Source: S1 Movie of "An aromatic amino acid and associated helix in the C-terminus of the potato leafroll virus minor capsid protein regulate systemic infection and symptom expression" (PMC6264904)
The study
The authors make mutants of the C-terminal region of RTP, the minor capsid protein of this phloem-limited plant virus, and test virus accumulation, movement and symptoms in host plants, RTP's interactions with itself and with the viral movement protein P17, and where RTP is found in cells.

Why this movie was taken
It belongs to the bimolecular fluorescence complementation (BiFC) assays. Mature (source) Nicotiana benthamiana leaves were agroinfiltrated with RTP lacking five amino acids (LFEYQ) near its C-terminus, fused to the N-terminal part of YFP, with P17 fused to the C-terminal part, and with an infectious virus clone. Yellow: YFP signal, expected where the two fusion proteins come together. Red: chloroplast autofluorescence. The grey background is not explained, probably transmitted light. Single panel, confocal microscopy, 3 days after infiltration. Printed clock 0 to 75.98 s over 90 frames (about 0.85 s apart if evenly spaced). Scale bar 50 µm.

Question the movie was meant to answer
Where in the cell is the yellow signal, what form does it take, and does its position change over time?

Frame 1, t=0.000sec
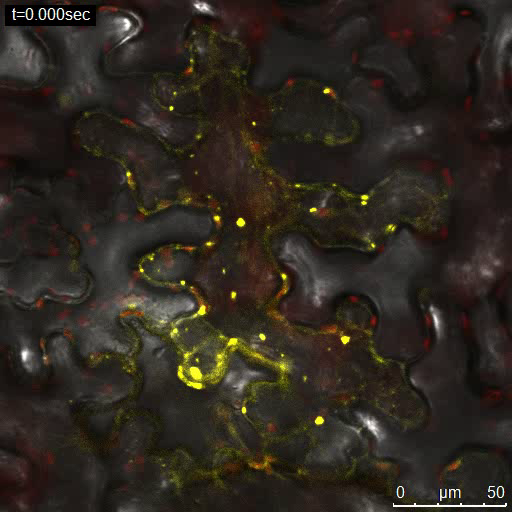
The main subject is a lobed epidermal pavement cell in a *N. benthamiana* source leaf. Its large central vacuole normally presses the cytoplasm into a thin layer against the wall, where actin and myosin drive streaming of organelles and other cargo. Agrobacterium has delivered the two fusions and the infectious clone. When RTP lacking LFEYQ comes close to P17, the YFP halves can fold into a fluorophore. Because that assembly is largely irreversible and can occur without a true interaction [PMC4100113], the signal marks where complexes have ended up, not necessarily where they formed. P17 is the viral movement protein, known from other work to reach plasmodesmata [PMC6265731], so the test is whether these complexes sit anchored at the wall or travel in the cytoplasm.

At time zero, reconstituted YFP already traces the cortical cytoplasm around the lobes, interspersed with chloroplasts, while most neighbours have little or none, as expected of patchy transformation. The complexes also form discrete bodies, from barely resolved specks to masses several micrometres across, too large for single plasmodesmata and probably aggregates. Some lie along the cell margin, including two short parallel bars at a bend in the right-hand lobe; others sit over the cell's interior, probably in cytoplasm beneath the outer wall or in transvacuolar strands. The strongest accumulation, a mass about 5 µm across with a curved bar beneath it, lies near the tip of a rounded lobe low in the cell. It could be perinuclear, though no marker identifies a nucleus. Mobility cannot be judged yet.

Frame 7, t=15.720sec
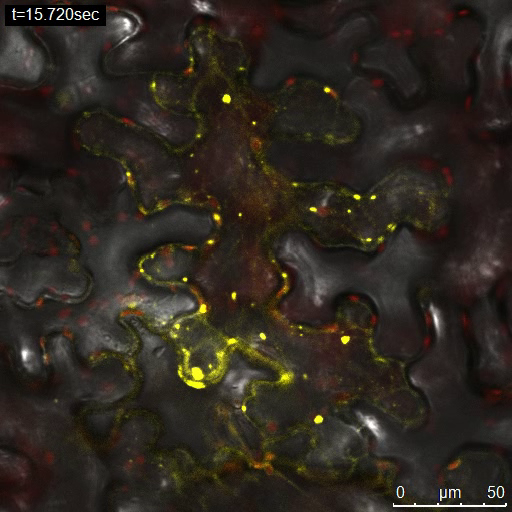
The cell is now clearly transporting some RTP–P17 complexes while holding others in place. The large central body, about 3–4 µm across, runs almost straight up the cell's main axis, covering about 55 µm at a steady 3.5 µm/s. Diffusion could not carry something that big so far and so straight, and walls and most chloroplasts stay put, so the tissue itself is not drifting. A smaller speck heads the same way, slowly at first and then faster, ending near where the large body began, which suggests a shared cytoplasmic track. In the right-hand lobe, a close pair separates along the margin.

The speed fits myosin-driven streaming along actin, probably carrying the bodies passively or attached to an organelle; neither filament nor motor is labelled. Several equally large bodies barely move, as does the bright pocket, so size alone does not decide mobility. The stationary ones may be tethered or in quiet cytoplasm; plasmodesmal anchoring is not shown.

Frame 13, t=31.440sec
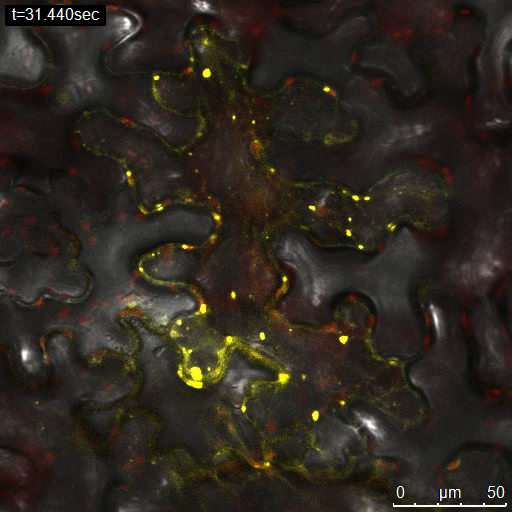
The cell keeps moving RTP–P17 bodies, but each one switches between travelling and waiting. The large body, which had run steadily, leaves at about 3.7 µm/s, slows over the next few seconds and nearly stops at the base of the apical lobe by about 24 s, then slips back 1–2 µm. The small speck behind it does the opposite, speeding up from 1–2 to about 4 µm/s and following nearly the same route for some 43 µm. That strengthens the case for a shared cytoplasmic lane, probably bundled actin. With one body stalled while another speeds up, flow or attachment must differ along it.

Elsewhere, one body crosses a left-hand lobe from one margin to the other, and two shift about 10 µm in the right-hand lobe, one leaving the margin. The pair that had separated there draws closer again. A marginal position can therefore be temporary. The bright pocket and several large bodies hardly move, so some restraint remains likely; no body visibly enters a neighbour.

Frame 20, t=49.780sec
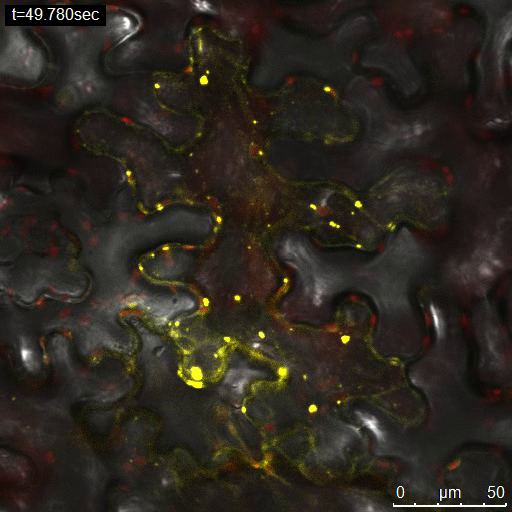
The cell now finishes one run, and most of its other bodies creep or stay put, with displacements mainly below about 10 µm in 18 s. The follower speck continues up the shared lane for about 17 µm, peaking near 3.6 µm/s, and by 39 s stops beside the big body at the base of the apical lobe, so both cargoes used one lane to reach the same place. The big body drifts another 3–4 µm back. Transport in this part of the lane then slows, probably through weaker flow or local obstruction.

Slow movement continues elsewhere. In the right-hand lobe, the marginal pair closes up by about 42 s and still appears as one body, so RTP–P17 masses may clump or fuse, although overlap in depth could look the same. Nearby, two other bodies travel together about 7–8 µm toward the main cell body, averaging 0.4 µm/s but in steps above 1 µm/s, possibly linked or sharing one strand. Another slides about 8 µm along a left-hand margin, showing that cortical location does not mean anchoring. One large basal body slides about 3 µm, so it is not fully fixed either. The bright pocket's main masses stay where they were.

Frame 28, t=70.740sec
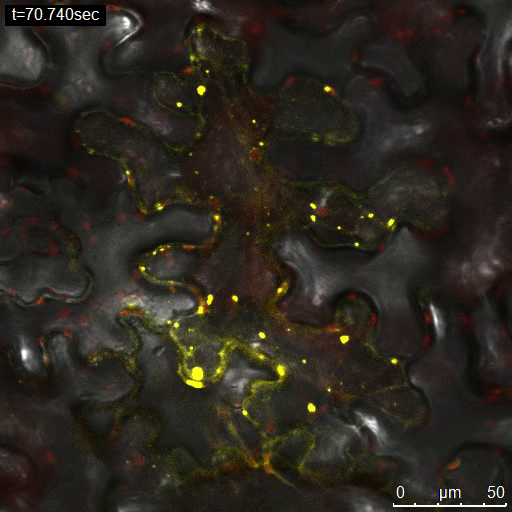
The cell resumes transport locally, and bodies that had moved together now part. In the right-hand lobe, the body left after the marginal pair closed up divides into two by about 58 s; one half then crosses to the far margin, averaging 1.3 µm/s and peaking near 2.5 µm/s, while the other creeps. That weakens the earlier suggestion of fusion: the two had probably only touched or overlapped in depth. The nearby travelling pair separates as well, the larger member carrying on about 10 µm toward the main cell body while its small partner stays, so they were not firmly linked. Opposed, independent moves within a few micrometres fit separate actin strands or intermittent motor attachment better than one bulk flow.

Near the apical lobe, a body parked at the margin until about 60 s runs inward, peaking near 2 µm/s, and then stalls; the big body drifts another 4–5 µm back, leaving its speck behind. An elongated body peels about 4 µm off a left-hand margin. The bright pocket's main masses and one large basal body remain fixed, but a second basal body has crept about 6 µm since the start, and a body at the pocket's shoulder has gone. The two bars at the bend of the right-hand lobe also hold, even as the crossing body arrives beside them. RTP–P17 complexes thus include a persistent stationary group and a mobile one, with no visible passage between cells.

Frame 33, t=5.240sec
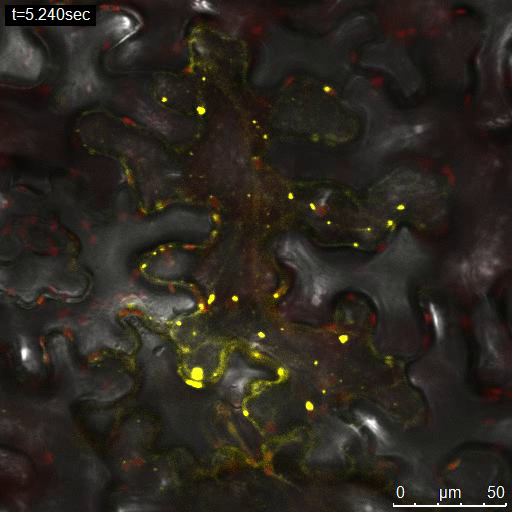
The cell carries on redistributing RTP–P17 bodies. The clock has restarted, but the bodies resume near where they had just been, not at their original starting points, so this is a second recording rather than a replay. The gap is unknown but probably short, because most bodies move little farther across it than between ordinary frames; I give speeds only within each recording.

In the right-hand lobe, the larger member of the former travelling pair swings round a stationary neighbour, then runs off toward the main cell body, speeding up from about 1 to 2 µm/s and ending roughly 10 µm away. This again suggests neighbours engage actin or flow independently. At the bend farther along that lobe, one body leaves the margin as another arrives, yet the two small bars already there stay in place beneath them. This site thus combines a resident signal with visiting bodies, and only the resident looks anchored. A faint thread between specks may be a shared cytoplasmic strand.

The big apical body drifts back another 9 µm, but along the margin of a side lobe, about 10 µm beside the lane it climbed, so it is not retracing that lane. The bright pocket's main masses and one large basal body remain fixed across the break, strengthening the case for lasting restraint.

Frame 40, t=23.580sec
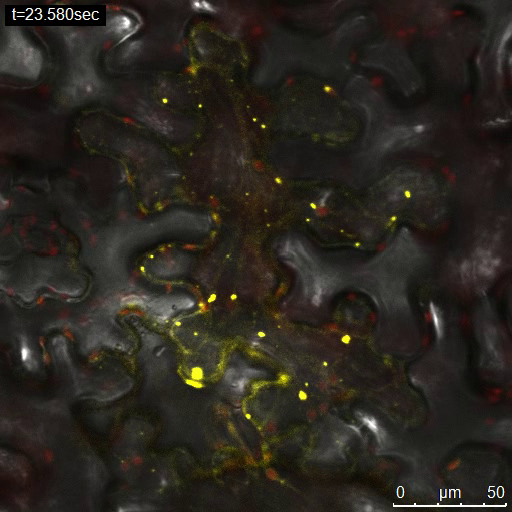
The cell sends the big RTP–P17 body away from the apical lobe, but not back down the lane it came up. It follows a faint strand along the margin of a side lobe at about 1–2 µm/s until 13 s, some 12 µm beside its earlier path, then turns toward the main axis and speeds up to roughly 4–6 µm/s. As it does so it dims and spreads into a broad disc, and it is lost by 21 s, more likely leaving the focal plane along a strand than disassembling. Its small companion creeps about 12 µm along the same margin. Meanwhile a faint speck climbs a thin thread in the lower cell body at about 2 µm/s. Opposite traffic on separate paths in one cell fits separate, oppositely oriented actin bundles.

In the right-hand lobe, a speck slides about 12 µm along the faint thread and then parks, supporting its reading as a cytoplasmic strand. The earlier runner now creeps to the margin near the lobe's base.

One large basal body shifts about 5 µm, mostly before 16 s, a bigger step than its earlier creep, so its restraint is loose. The other basal body and the bright pocket's main masses still hold.

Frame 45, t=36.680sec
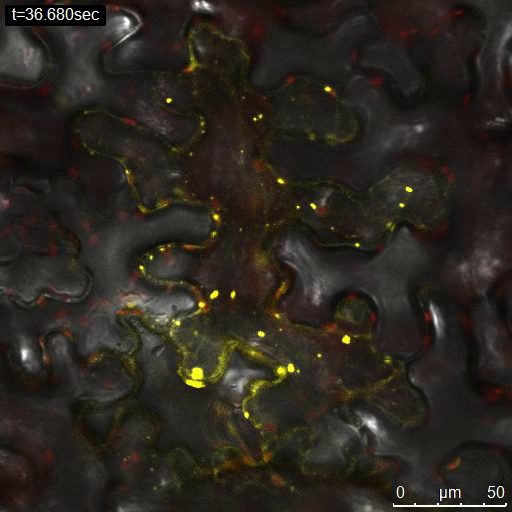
The cell now mobilises a large RTP–P17 body at its base that had been idling. It holds until about 26 s, starts slowly, peaks near 2 µm/s around 30 s, then continues at roughly 1 µm/s, covering about 13 µm to the cortical cytoplasm at a bend in the margin. A tiny satellite stays beside it throughout but changes from leading to trailing, which suggests a shared strand or loose tether. In the last few seconds the bright accumulation at that bend moves the same way by 3–4 µm, so local flow, or contact between the two, probably carries both.

In the right-hand lobe, a marginal body waits until about 31 s, then leaves at around 1 µm/s, while a speck nearer the main cell body does the opposite, moving early and then parking. Such staggered starts again favour local engagement over one cell-wide flow.

The bright pocket and another large basal body still hold. Approach to the margin does not show delivery to plasmodesmata.

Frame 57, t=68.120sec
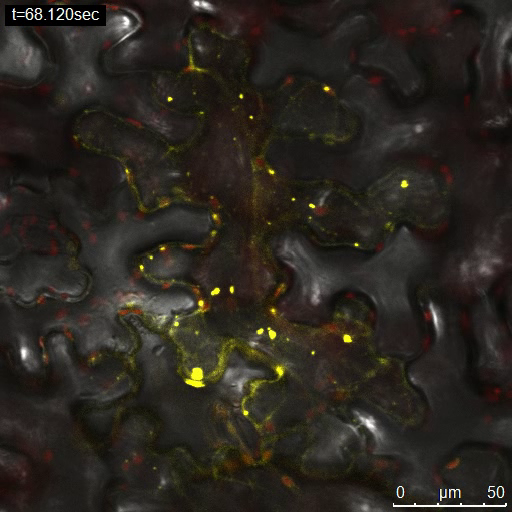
The cell sends its large basal RTP–P17 body back from the marginal bend, so reaching the cortex was only a brief stop. The body leaves at up to 1.8 µm/s, creeps or pauses from about 42 to 58 s, then picks up again to about 1.2 µm/s, and is still moving when it comes alongside a stationary body roughly 17 µm away. The bright accumulation at the bend stays, so contact there was loose. The satellite lags, catches up by about 58 s and then slips past to the other side, which again favours a shared strand or weak tether.

In the right-hand lobe, two bodies about 7 µm apart come together within about 5 s and end looking like one; given the earlier parting, fusion remains unproven. Near the apical lobe another pair separates by about 10 µm, while a marginal body waits until about 52 s before sliding 6 µm. A faint strand now shows along the main axis, probably a cytoplasmic lane in focus.

The bright pocket's main masses and another large basal body still hold.

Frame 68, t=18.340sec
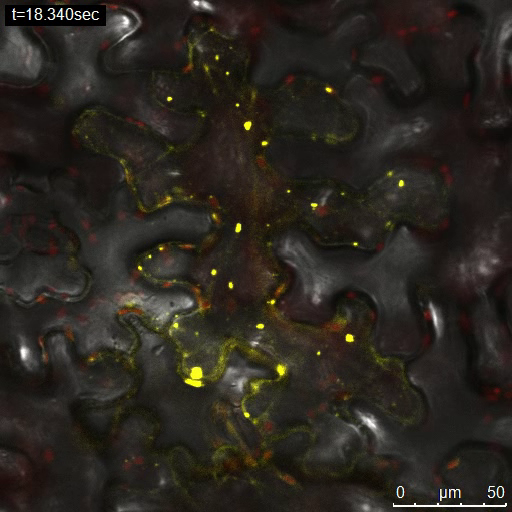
The cell now gives the main axis its fastest transport so far, toward the apical lobe. The large basal RTP–P17 body moves on past its stationary neighbour at about 1.5 µm/s. A third recording then begins, after an unknown but probably short gap, with bodies near where they were. The body starts at about 1 µm/s, runs at over 4 µm/s from about 5 s, peaks near 7 µm/s around 12 s, and covers some 75 µm. A speck ahead takes nearly the same lane, peaks at about 7 µm/s and slows first, which fits transport along bundled actin, driven directly or by flow.

Nearby bodies join at different paces: one elongated body creeps, then accelerates to about 2 µm/s, and another leaves the left-hand margin. The neighbour the runner passed and another mid-axis body barely move, so engagement remains local.

In the right-hand lobe, the merged-looking body splits again by about 73 s, arguing against fusion. The bright pocket's main masses, the other large basal body and the paired bars on the right-hand margin still hold, and no body visibly enters a neighbouring cell.

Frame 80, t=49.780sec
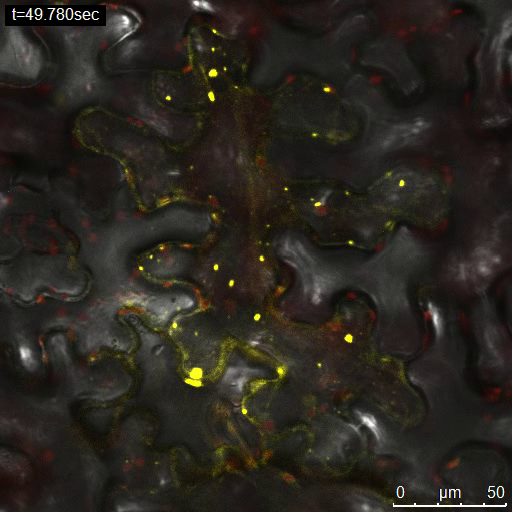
The cell keeps gathering RTP–P17 bodies at the base of the apical lobe, and now one large body overtakes another on the way. The earlier runner only creeps at about 0.5–0.6 µm/s until 39 s. A second, elongated body climbs behind it, peaking near 4.5 and again near 4 µm/s with a slower stretch of about 2 µm/s between, covers some 60 µm, passes within about 8 µm and parks at the lobe. The runner then picks up to nearly 3 µm/s and enters just beyond it. Different speeds side by side argue against one uniform stream and fit neighbouring actin lanes or uneven motor attachment.

A faint speck, probably the same one throughout, follows the visible axial strand at about 3–5.5 µm/s between about 34 and 45 s, the best support yet that this strand is a transport lane. Lower down, a marginal body detaches and moves about 20 µm inward in two bursts.

The right-hand lobe is quiet, and the bright pocket's main masses and one large basal body still hold, so this traffic is local. Gathering in the apical lobe is not evidence of export.

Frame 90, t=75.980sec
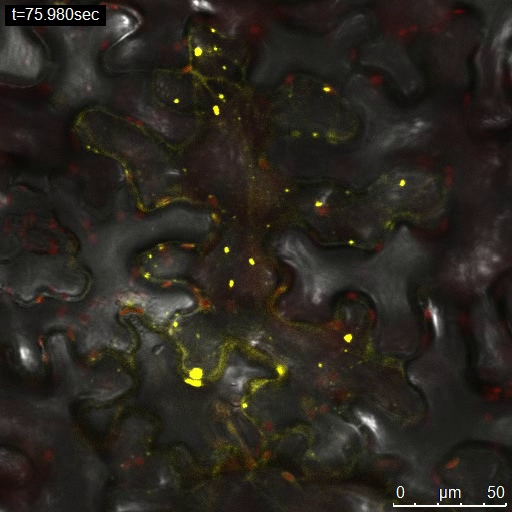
The cell fires another RTP–P17 body up the axial lane: the one that had left the margin some 40 s earlier. It sits still until about 55 s, climbs at about 3 µm/s, then exceeds 7 µm/s around 69 s, matching the fastest earlier run, and slows beside the elongated body at the apical lobe's base, some 73 µm away. It follows the visible axial strand for most of the way, so this lane carries large bodies as well as specks. A larger body lower on the axis creeps about 5 µm until about 70 s, then accelerates up the same route to about 5 µm/s, so slow bodies can be recruited abruptly.

In the apical lobe, branched cytoplasmic strands come into view. The earlier runner creeps 11 µm farther in, while the elongated body drifts 6 µm back, so the lobe also holds opposing movements.

The right-hand lobe stays quiet, and the bright pocket's main masses, one basal body and the paired bars at the right-hand margin hold to the end. The complexes therefore occupy cortical cytoplasm, strands and aggregates, with changing positions and pauses consistent with actomyosin transport; plasmodesmal targeting and cell-to-cell passage remain undemonstrated.

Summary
A transformed pavement cell carries RTP–P17 complexes through the thin cytoplasm around its vacuole, probably by actin–myosin streaming, while holding some in place. The clock runs three times, with unknown but probably short gaps and continuous body positions.

In the first recording, a 3–4 µm body and a smaller speck run up the main axis at about 3.5–4 µm/s. The large body stalls by 24 s and the speck stops beside it by 39 s; movement is then mostly short and local.

In the second, that body leaves along a side-lobe margin, then dives out of focus toward the main axis at 4–6 µm/s and is lost by 21 s. A basal body reaches the margin at about 37 s, then heads back and is still moving at 68 s.

In the third, upward traffic dominates. Runs peak near 7 µm/s at about 12 s and again near 69 s, and bodies gather in the apical lobe. By 75.98 s, more are climbing.

The bright pocket's two main masses, one large basal body and a pair of bars on the right-hand margin stay put across all three. Other bodies alternate between pausing and moving, so engagement with the transport machinery looks local and reversible.

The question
The movie answers this partly. Reconstituted YFP lies in the cortical cytoplasm and strands, as faint diffuse signal plus discrete bodies from specks to several micrometres; the margin and bodies are clear at first-recording 0.000 s, and branched strands at third-recording 75.980 s.

Position clearly changes: the large body has moved from mid-axis to the apical lobe by first-recording 49.780 s, and a basal body is displaced by second-recording 68.120 s. A minority remains fixed, some of it at the margin.

Exact compartments are unresolved, because one focal plane without actin, nuclear or plasmodesmal markers cannot identify them. Plasmodesmal targeting is not shown: even the fixed marginal bars could be aggregates. YFP halves can also join without a true interaction [PMC4100113], and no BiFC control or wild-type RTP appears here, so neither the RTP–P17 interaction nor the effect of deleting LFEYQ can be judged from this movie alone.

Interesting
1. Similar-sized bodies differ in mobility: one basal body stays while another creeps, then runs. At one marginal bend, visiting bodies come and go while two bars stay. Reversible tethering or local actin engagement could explain this. I am confident of the difference but not its cause. Imaging actin, ER and plasmodesmal markers before and after latrunculin B, or with dominant-negative myosin XI tails, would test it.

2. Bodies meet, look merged, then part (right-hand lobe: first recording, 42–58 s; second recording, about 44–73 s). They may be solid-like aggregates or organelle-attached cargo rather than freely fusing droplets. Confidence is moderate, since depth overlap could mimic contact. In the study's companion movies, GFP-tagged RTP with or without these residues also forms bodies, some of which move along margins or strands, so such bodies are not unique to BiFC. Fast z-stacks and photobleaching recovery would help.

3. The cell carries traffic both toward and away from the apical lobe, but the clearest return run took a separate path about 12 µm from the upward lane. Separate, opposing actin bundles therefore fit better than reversal of one lane, though no filament is labelled. In this species, inert viral-protein inclusion bodies are carried at about 1 µm/s on average, probably passively, whereas a myosin-receptor compartment averages about 3 µm/s [PMC4591342]. Passive flow could thus explain much of the slow traffic, but speed alone cannot identify the mechanism. Tracking labelled actin, Golgi and viral bodies together would separate these, and would show whether the flow is virus-specific.

